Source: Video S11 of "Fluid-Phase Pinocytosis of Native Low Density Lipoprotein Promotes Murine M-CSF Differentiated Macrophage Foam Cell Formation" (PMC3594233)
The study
The authors grow macrophages from mouse bone marrow with the growth factor M-CSF for about a week, and use inhibitors and mutant mice to test how these cells take up low-density lipoprotein and fluid. One route examined is macropinocytosis, in which ruffles of the cell membrane fuse with the plasma membrane to form large vacuoles called macropinosomes.

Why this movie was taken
It belongs to a set testing different inhibitors alongside a drug-vehicle control. Wild-type (C57BL/6) macrophages were pretreated 30 min with 500 nM bafilomycin A1, an inhibitor of the vacuolar type H(+)-ATPase, without serum or M-CSF. They were then filmed during 30 min in fresh serum-free medium with M-CSF (50 ng/ml) and the drug. Single panel, phase contrast, 20X objective, no fluorescent marker. One image every 10 s for 30 min (180 images; the file repeats some frames). No clock or scale bar is visible.

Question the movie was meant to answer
What do membrane ruffling and macropinosome formation look like in macrophages given M-CSF in the presence of bafilomycin A1?

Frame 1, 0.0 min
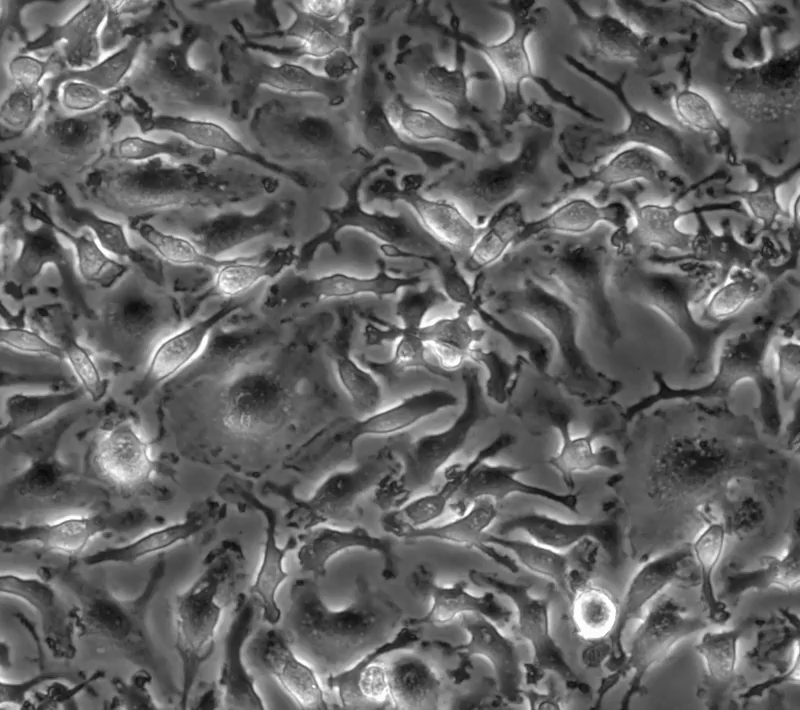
These are mouse macrophages grown from bone marrow, a crowded population that continually samples its fluid surroundings. When M-CSF binds its receptor tyrosine kinase, CSF1R, it is known to drive PI3-kinase and Rac signalling, and actin then pushes up sheets of membrane at the cell margin. Some of these ruffles fold back and fuse with the plasma membrane, trapping medium in macropinosomes, which normally acidify as the V-ATPase pumps in protons and they mature toward lysosomes. Bafilomycin blocks that pump, so the experiment asks whether ruffling and vacuole formation, the steps upstream of acidification, still proceed without it. Phase contrast can show the vacuoles but not their pH.

After 30 minutes with drug and no M-CSF, the cells are still attached and well shaped: spindle-shaped and branched cells lie among very broad, thinly spread ones with dense, granular centres, and only a few are rounded and bright. Dark, crumpled folds at many process tips and cell edges are probably ruffles, suggesting some activity already, either basal or an early response to M-CSF; one still image cannot show whether they are moving. Large, clear vacuoles are scarce, so this is a useful baseline for macropinosome formation.

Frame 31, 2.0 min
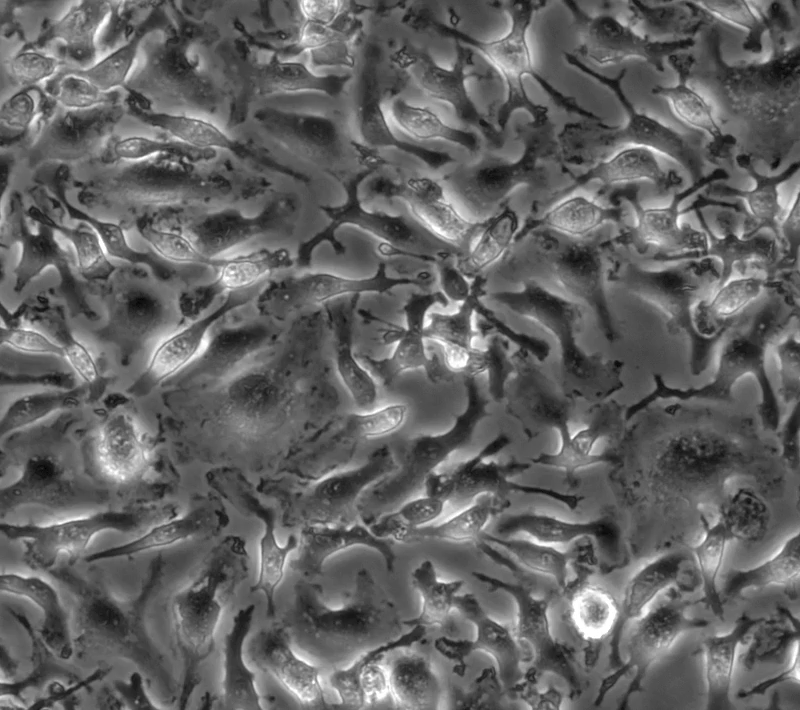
The macrophages' ruffling machinery is running with the V-ATPase pump blocked. The dark, crumpled folds at process tips and margins change shape, appear and collapse within tens of seconds, so they behave like active ruffles, as the first note suspected. That turnover fits actin sheets being built and dismantled under CSF1R signalling, although without an unstimulated film, basal ruffling could account for some of it.

One spindle-shaped cell in the middle of the field also pulls in one end. Its tip thins first, then between about 1.1 and 1.4 min it withdraws abruptly, leaving bare substrate and a shorter, thicker, brighter body, while the opposite end stays joined to a broad, folded sheet. This looks like tail retraction, probably adhesions letting go under actomyosin tension.

Below it, a ruffle gives the first sign of fluid being enclosed. A crumpled cluster of folds on a narrow process thickens at about 1 min, and by 1.4 min two or three round, bright bodies lie inside it; some are still there at 2.0 min as the folds around them thin. They could be young macropinosomes, but open pockets between folds would also look bright. There is no widespread vacuolation yet.

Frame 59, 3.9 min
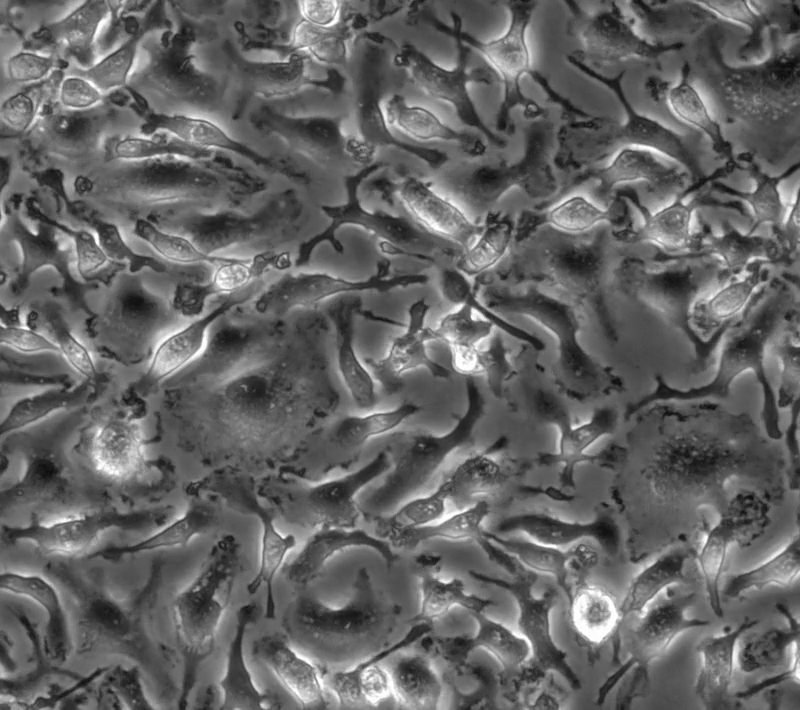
The macrophages are sustaining their ruffling, and it now involves more of the cell margin. The very broad cell in the right half of the field gains a rim of dark folds along its upper edge, and several process tips curl into small looped clusters. These loops could be ruffles closing into cups, the step before fluid is trapped. The round, bright bodies left in the narrow process shrink to small spots by about 2.6 to 2.9 min, and small bright spots still lie along it at 3.9 min: macropinosomes shrinking or moving away, or pockets flattening out. Large clear vacuoles remain scarce, so ruffling runs ahead of any visible macropinosome build-up.

The cell that had pulled in its end reverses course. By about 2.6 min its blunt, bright end sharpens, then extends as a tapered process over the bare substrate while the body flattens and darkens. That makes tail retraction less likely; cycling protrusion and withdrawal fits better, probably as actin assembly and new adhesions again outweigh contraction.

Below it, another cell, beside the narrow process, gathers a mass of folds over its body, which becomes more rounded and lumpy. Actin can evidently still reshape a whole cell body with the drug present.

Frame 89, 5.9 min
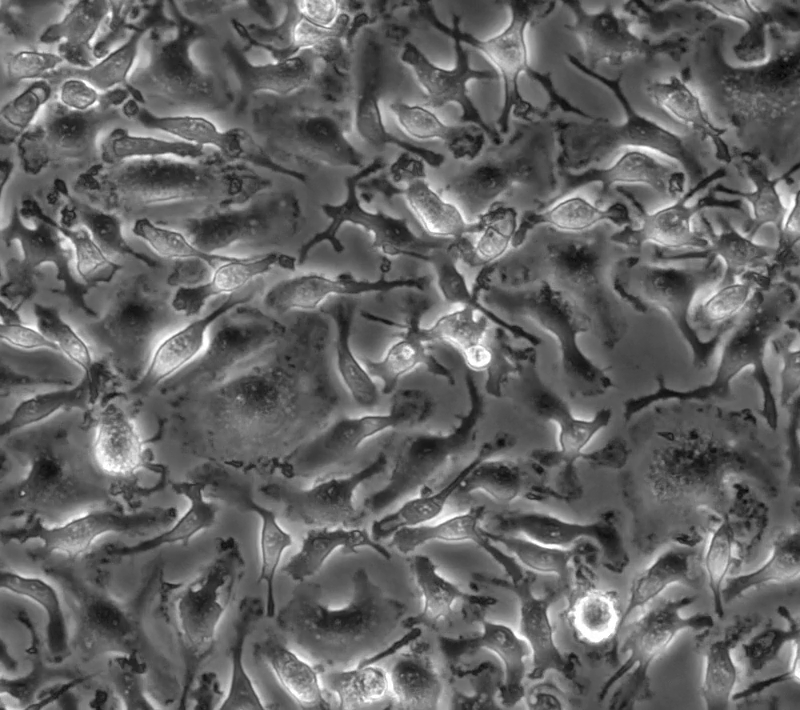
The macrophages are now turning protrusion into broad ruffling fronts. The spindle-shaped cell in the middle, the one that had re-extended its process, pushes that tip farther, gathers dark folds from about 4.4 min, and by 5.9 min has spread it into a rounded, folded sheet over bare substrate. Its narrow process has become a wide lamella, as expected if branched actin assembly, probably Rac-driven, is taking over at the tip.

The lumpy cell below it, still covered in folds, gains a small, round, evenly bright body at its flank by about 4.4 min. Unlike the folds it keeps a smooth outline and stays bright and nearly in place to 5.9 min, so it is the best candidate so far for a sealed macropinosome, although its closure cannot be seen.

Ruffles also rise on the upper surface of the very broad cells. In the one left of centre, folds appear beside the nucleus at 4.2 min and mostly collapse by 4.9 min; another patch comes and goes nearer its margin. The broad cell on the right loses much of its rim of folds. Ruffling therefore continues with bafilomycin present, but most ruffles still collapse without leaving an obvious vacuole.

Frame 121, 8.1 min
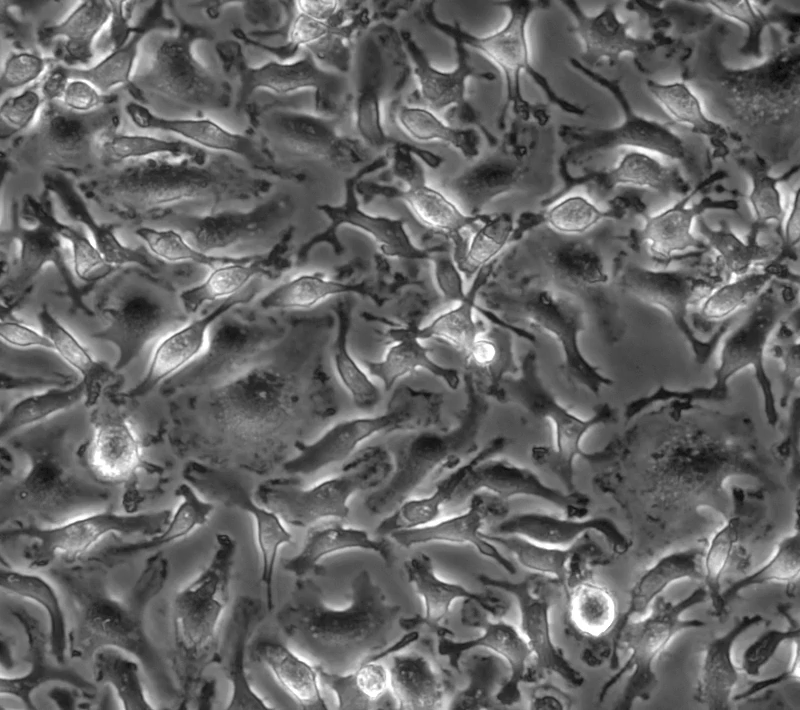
The macrophages keep relocating their ruffling: new fronts form while older ones collapse. The spindle-shaped cell in the middle keeps its new lamella, which spreads wider and thinner with dark folds scattered across it, while the body behind flattens. Just below, a second cell pushes a lobe into the open gap from about 6.5 min, and by 7.0 min it is densely folded. Such local bursts probably reflect patches of PI3-kinase and Rac activity switching on and off within each cell.

The likely macropinosome in the cell below lasts about three minutes in all. It stays round and bright until about 7.0 min, dims by 7.3 to 7.6 min and is gone by 8.0 min. Other studies describe macropinosomes moving toward the cell centre and fusing with endolysosomes (PMC4310286); this one hardly moves, so it has probably shrunk, fused or left focus.

The broad cell on the right quietens. Folds over its centre subside after about 7 min, and the ruffled mass at its lower margin, still dark at 7.3 min, has shrunk to a small remnant by 8.1 min, leaving a smooth sheet with no obvious large vacuole. Ruffling clearly continues with bafilomycin present; lasting vacuoles are rare.

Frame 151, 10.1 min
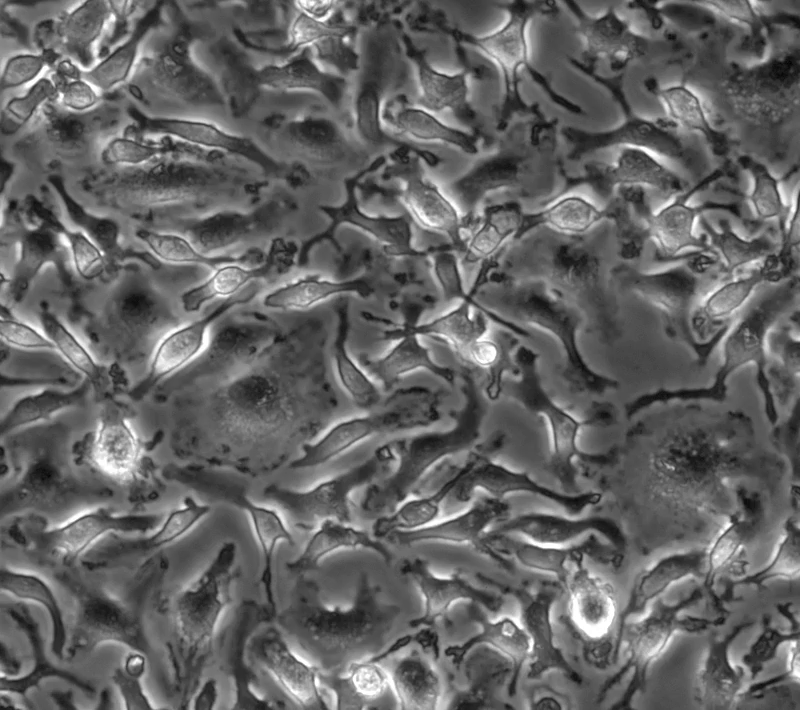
The macrophages are still ruffling with the V-ATPase blocked, and two cells now fold membrane into bright-centred cups. In a small cell near the bottom of the field, to the left of the rounded, bright cell, folds rise on the upper surface from about 9.0 min, stand up as a peak by 9.6 to 9.9 min, and at 10.1 min enclose an angular, bright-rimmed body. Farther left, a small dark fold at a process tip swells from about 9.6 min into a rounded, bright-centred loop by 10.1 min. Both bodies grow out of ruffles, so they are cups or very young macropinosomes; whether they have sealed cannot be told yet.

The very broad cell on the right re-protrudes where it had gone smooth: the bright-edged gap at its lower margin narrows from about 8.8 min, and dark folds return there. Granules beside its nucleus look coarser, possibly from small macropinosomes fusing. The broad cell left of centre clears the folds over its nucleus, without an obvious large vacuole.

The rounded, bright cell also elongates into a textured, less refractile end, probably starting to spread. Actin-driven remodelling thus persists, while vacuole build-up remains sparse.

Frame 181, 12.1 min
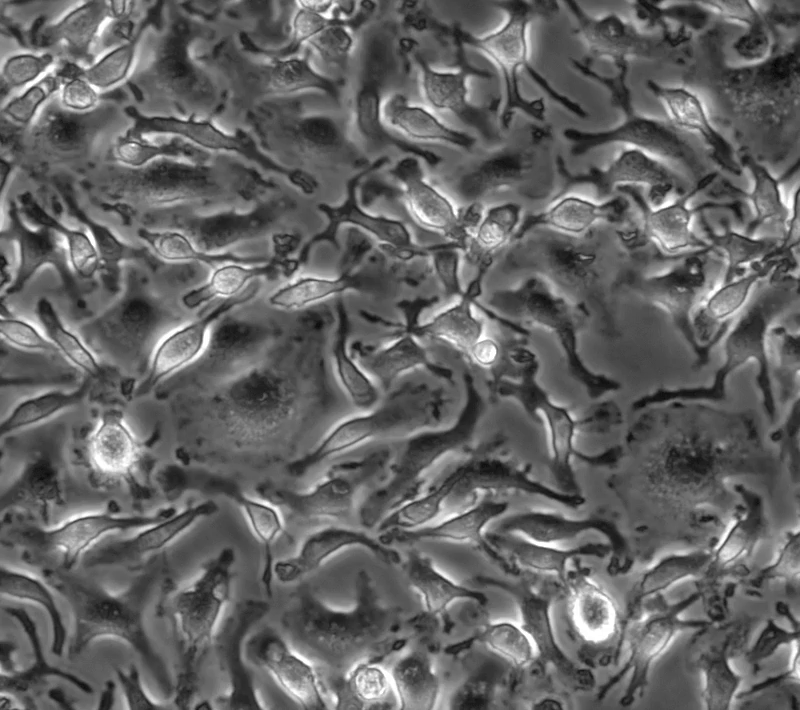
The macrophages keep folding membrane, but the folds are still resolving mostly without lasting vacuoles. In the small cell near the bottom of the field, the bright-rimmed body I suggested might be a macropinosome is lost within about 20 seconds, by 10.4 min. The loop at the process tip farther left stays ring-like until about 10.5 min, then splits into two dark, folded lobes by 10.8 min. Open cups that fell back fit both better than sealed macropinosomes.

The broad cell to the right of centre shows a dorsal ruffle's life more fully. Dark folds over its surface separate into lumps by 10.8 min, cluster and curl by 11.5 min, then contract to a small, angular, bright-edged remnant at 12.1 min. That could be membrane closing over trapped medium, but its irregular outline looks more like a collapsing fold.

Lower down, an elongated cell loses the loop at its tip while scalloped ruffles build along its flank, so protrusion has probably shifted along the same cell. V-ATPase block is thus not stopping actin-driven ruffle turnover; whether cups seal remains uncertain.

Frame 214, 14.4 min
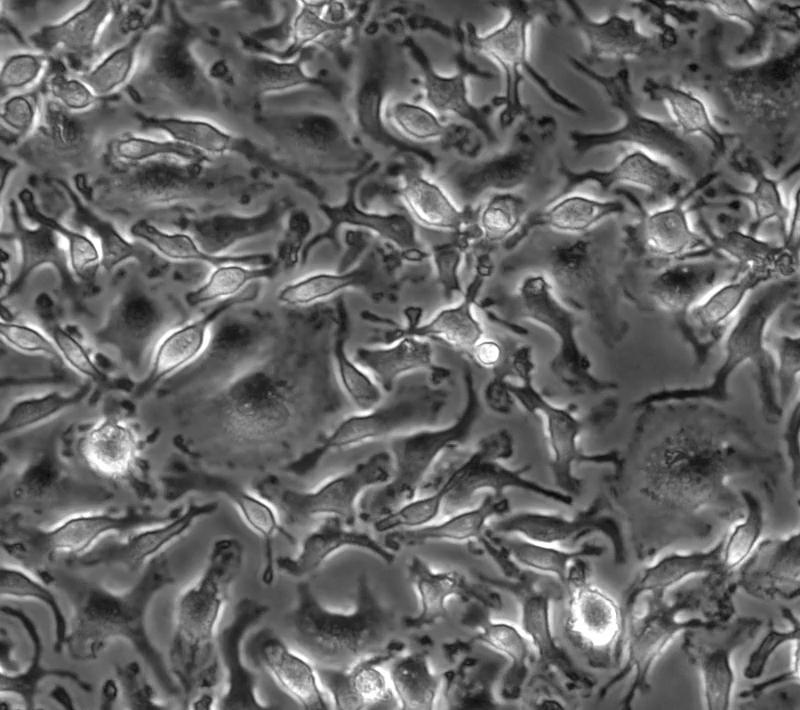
The macrophages are still converting protrusion into ruffles, and one now shifts its activity from end to end. In the elongated cell bordering the bare gap right of centre, a small dark fold appears at the upper end near 12.9 min, opens into a loop by 13.2 to 13.6 min, and becomes a bright-capped, folded tip by 14.0 min. Meanwhile its body narrows and its opposite foot shortens. Actin assembly has probably concentrated at the new tip while contraction and loss of adhesion draw in the other end. The loop resembles an open cup, but it merges into the folded tip without leaving a clear vacuole.

The angular remnant on the neighbouring broad cell disappears by about 12.9 min, which supports a collapsed fold over a macropinosome. Better candidates are round, sharply outlined bodies inside a few compact cells, including one in the upper middle of the field; still, a nucleus or overlying ruffle could look similar. Bafilomycin leaves cup-like ruffling intact, with no broad vacuole build-up yet.

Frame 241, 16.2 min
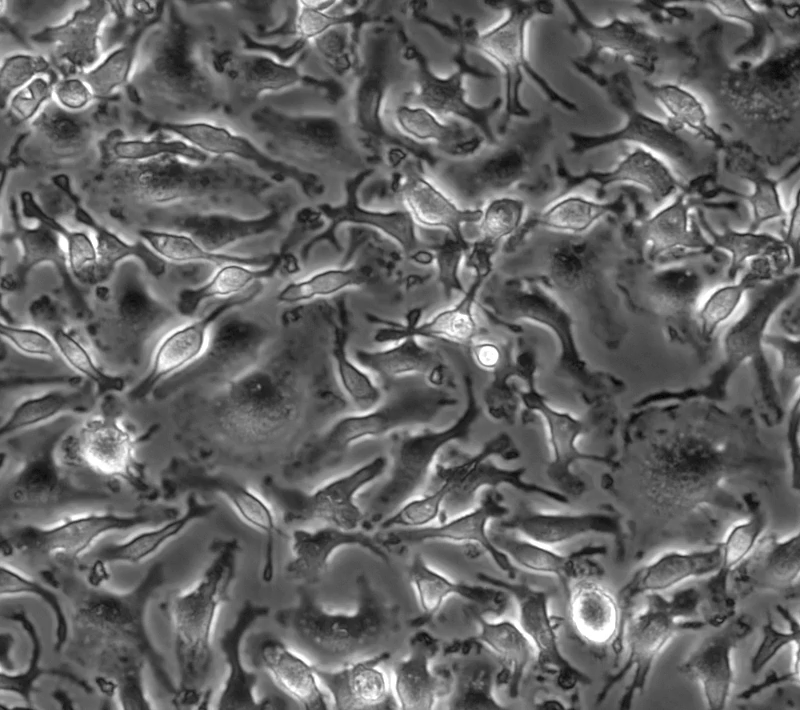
The macrophages are now laying some ruffles down as spread membrane and folding others back. In the elongated cell bordering the bare gap, the bright-capped tip loses its cap by 15.0 min, then fans into a thin lamella along the substrate by 15.2 min and stays spread as the cell curves. The fold has probably flattened and adhered, so its membrane went into spreading, with no sign that it sealed around fluid.

On the broad cell below the gap, a dorsal fold beside the nucleus curls into a tight, bright-edged cluster at 14.7 to 15.0 min and is mostly gone by 15.2 min; dark folds then line its upper margin. This repeats the earlier collapse without a lasting large vacuole, though tiny macropinosomes could be missed.

The round body in the compact upper-middle cell loses its crisp outline as that cell reshapes, weakening my suggestion that it was a macropinosome. Ruffling remains vigorous with bafilomycin.

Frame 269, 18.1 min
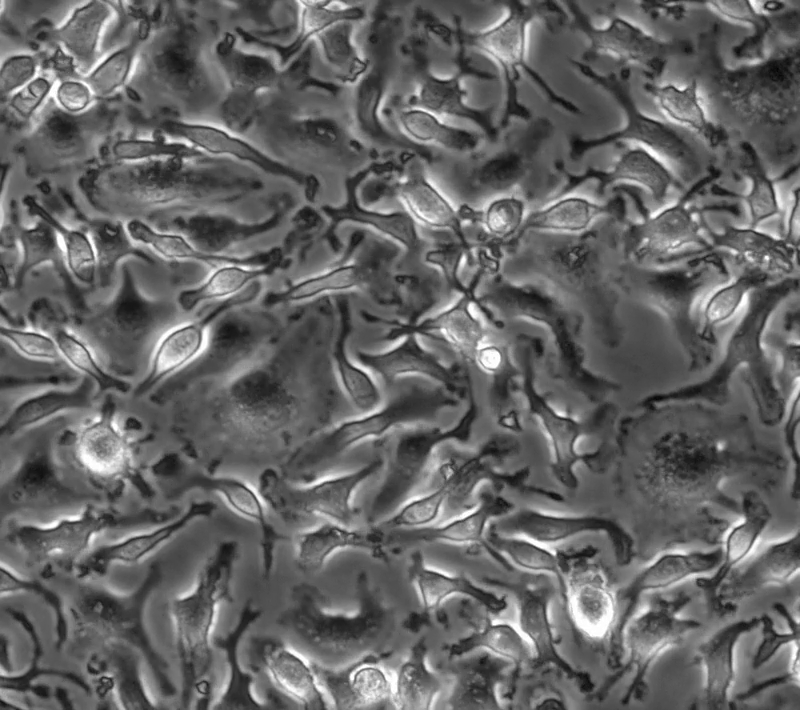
The macrophages are still raising ruffles and losing them again, while some draw rounded bodies out into flatter shapes. Below the small, rounded, bright cell mid-field, a patch of dark folds gathers into a finger-like tip by 17.1 min, opens into a bright-centred loop by 17.5 min, and shrinks to an angular ring by 18.1 min. That path fits a cup folding in on itself, but no round vacuole is left, so sealing remains unproven.

The branched cell beside that rounded one loses much of its brightness between 16.8 and 17.1 min, probably as its body thins and spreads. The large, bright cell lower right also pushes out a wider, folded sheet as its refractile body shrinks, supporting the earlier suggestion that it is spreading.

A round, bright body inside a spindle-shaped cell upper left of centre fades by about 17.5 min: a shrinking vacuole, or a local bulge flattening. The broad cell on the right loses its marginal folds, and a compact, bright body at the edge of its perinuclear granules stands out more and more from 16.2 to 18 min. It was faintly visible earlier in the film, so it may be an older vacuole swelling rather than a new macropinosome, or a thick spot in the cell.

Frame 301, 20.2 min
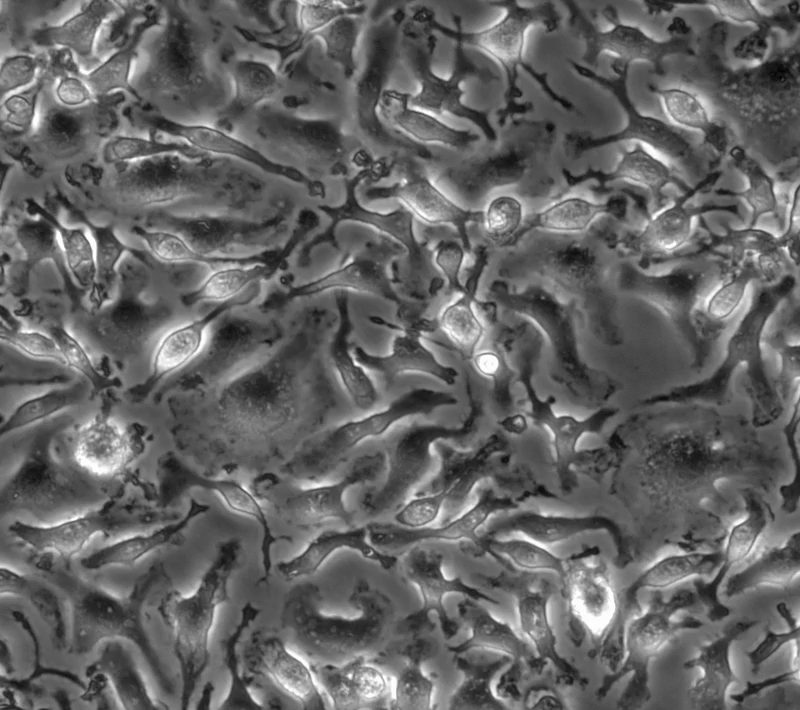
The macrophages are reusing the same patches of membrane for ruffling. Below the small, rounded, bright cell, the angular ring closes down by 18.8 min, expands into a crumpled cluster by 19.1 to 19.5 min, and contracts to a bright-centred ring again at 20.2 min. This suggests a local signalling site, probably PI3-kinase and Rac, firing repeatedly, and makes the earlier ring more likely a pause between bursts than a sealed macropinosome.

The broad cell on the right rebuilds folds along the margin facing the branched cell from about 19.1 min, while that branched cell sends out a new arm and becomes star-shaped. A cell lower in the field bunches into a bright, granular mass by 19.1 min, then flattens without clear vacuoles remaining.

Two cells I described as spreading partly reverse: the branched one mid-field rounds up again, and the large bright cell's folded sheet shrinks as its refractile body extends. Bafilomycin still leaves remodelling intact.

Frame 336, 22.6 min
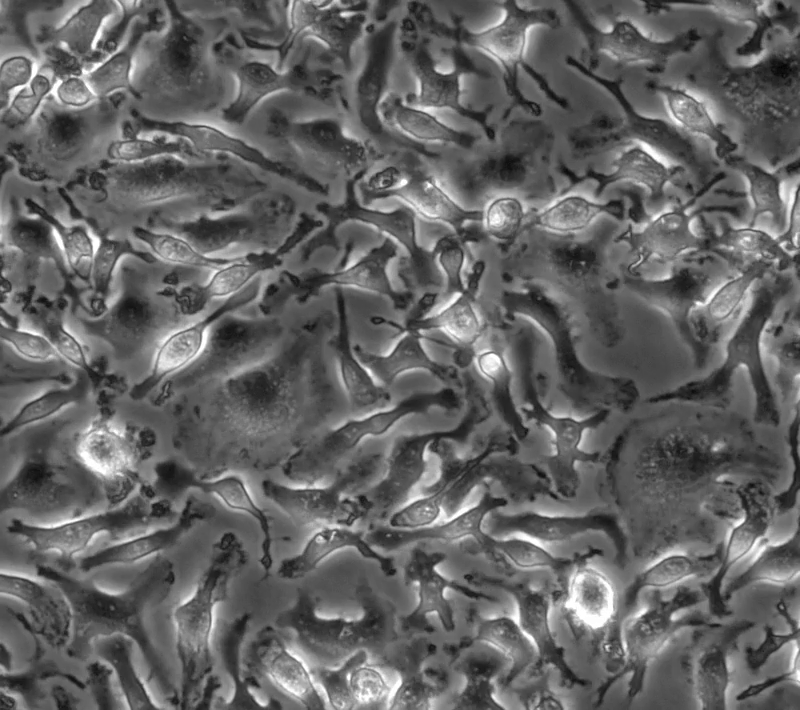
The macrophages are still closing ruffles into loops, and one path can now be placed on a particular cell. The recurring ring below the small, rounded, bright cell seems to sit at the tip of that cell's process: it opens at 20.6 min, tightens at 21.0 min and merges into the tip by 21.4 min. A small fold reappears there at about 21.8 min, then the process narrows and the cell body becomes teardrop-shaped. This supports repeated ruffling at one site over a sealed vacuole.

The angular cell to its left raises bright-flecked folds at 20.6 to 21.0 min that vanish by 21.4 min, leaving a smooth body. In the arched cell lower down, ruffling at one end is followed by small bright-rimmed bodies at 22.6 min, plausible macropinosomes, though sealing is unseen.

The broad cell on the right rounds out into a smooth, well-defined margin, probably as protrusion spreads evenly. The large bright cell below loses its pointed end and rounds up. V-ATPase block still spares these actin-driven changes.

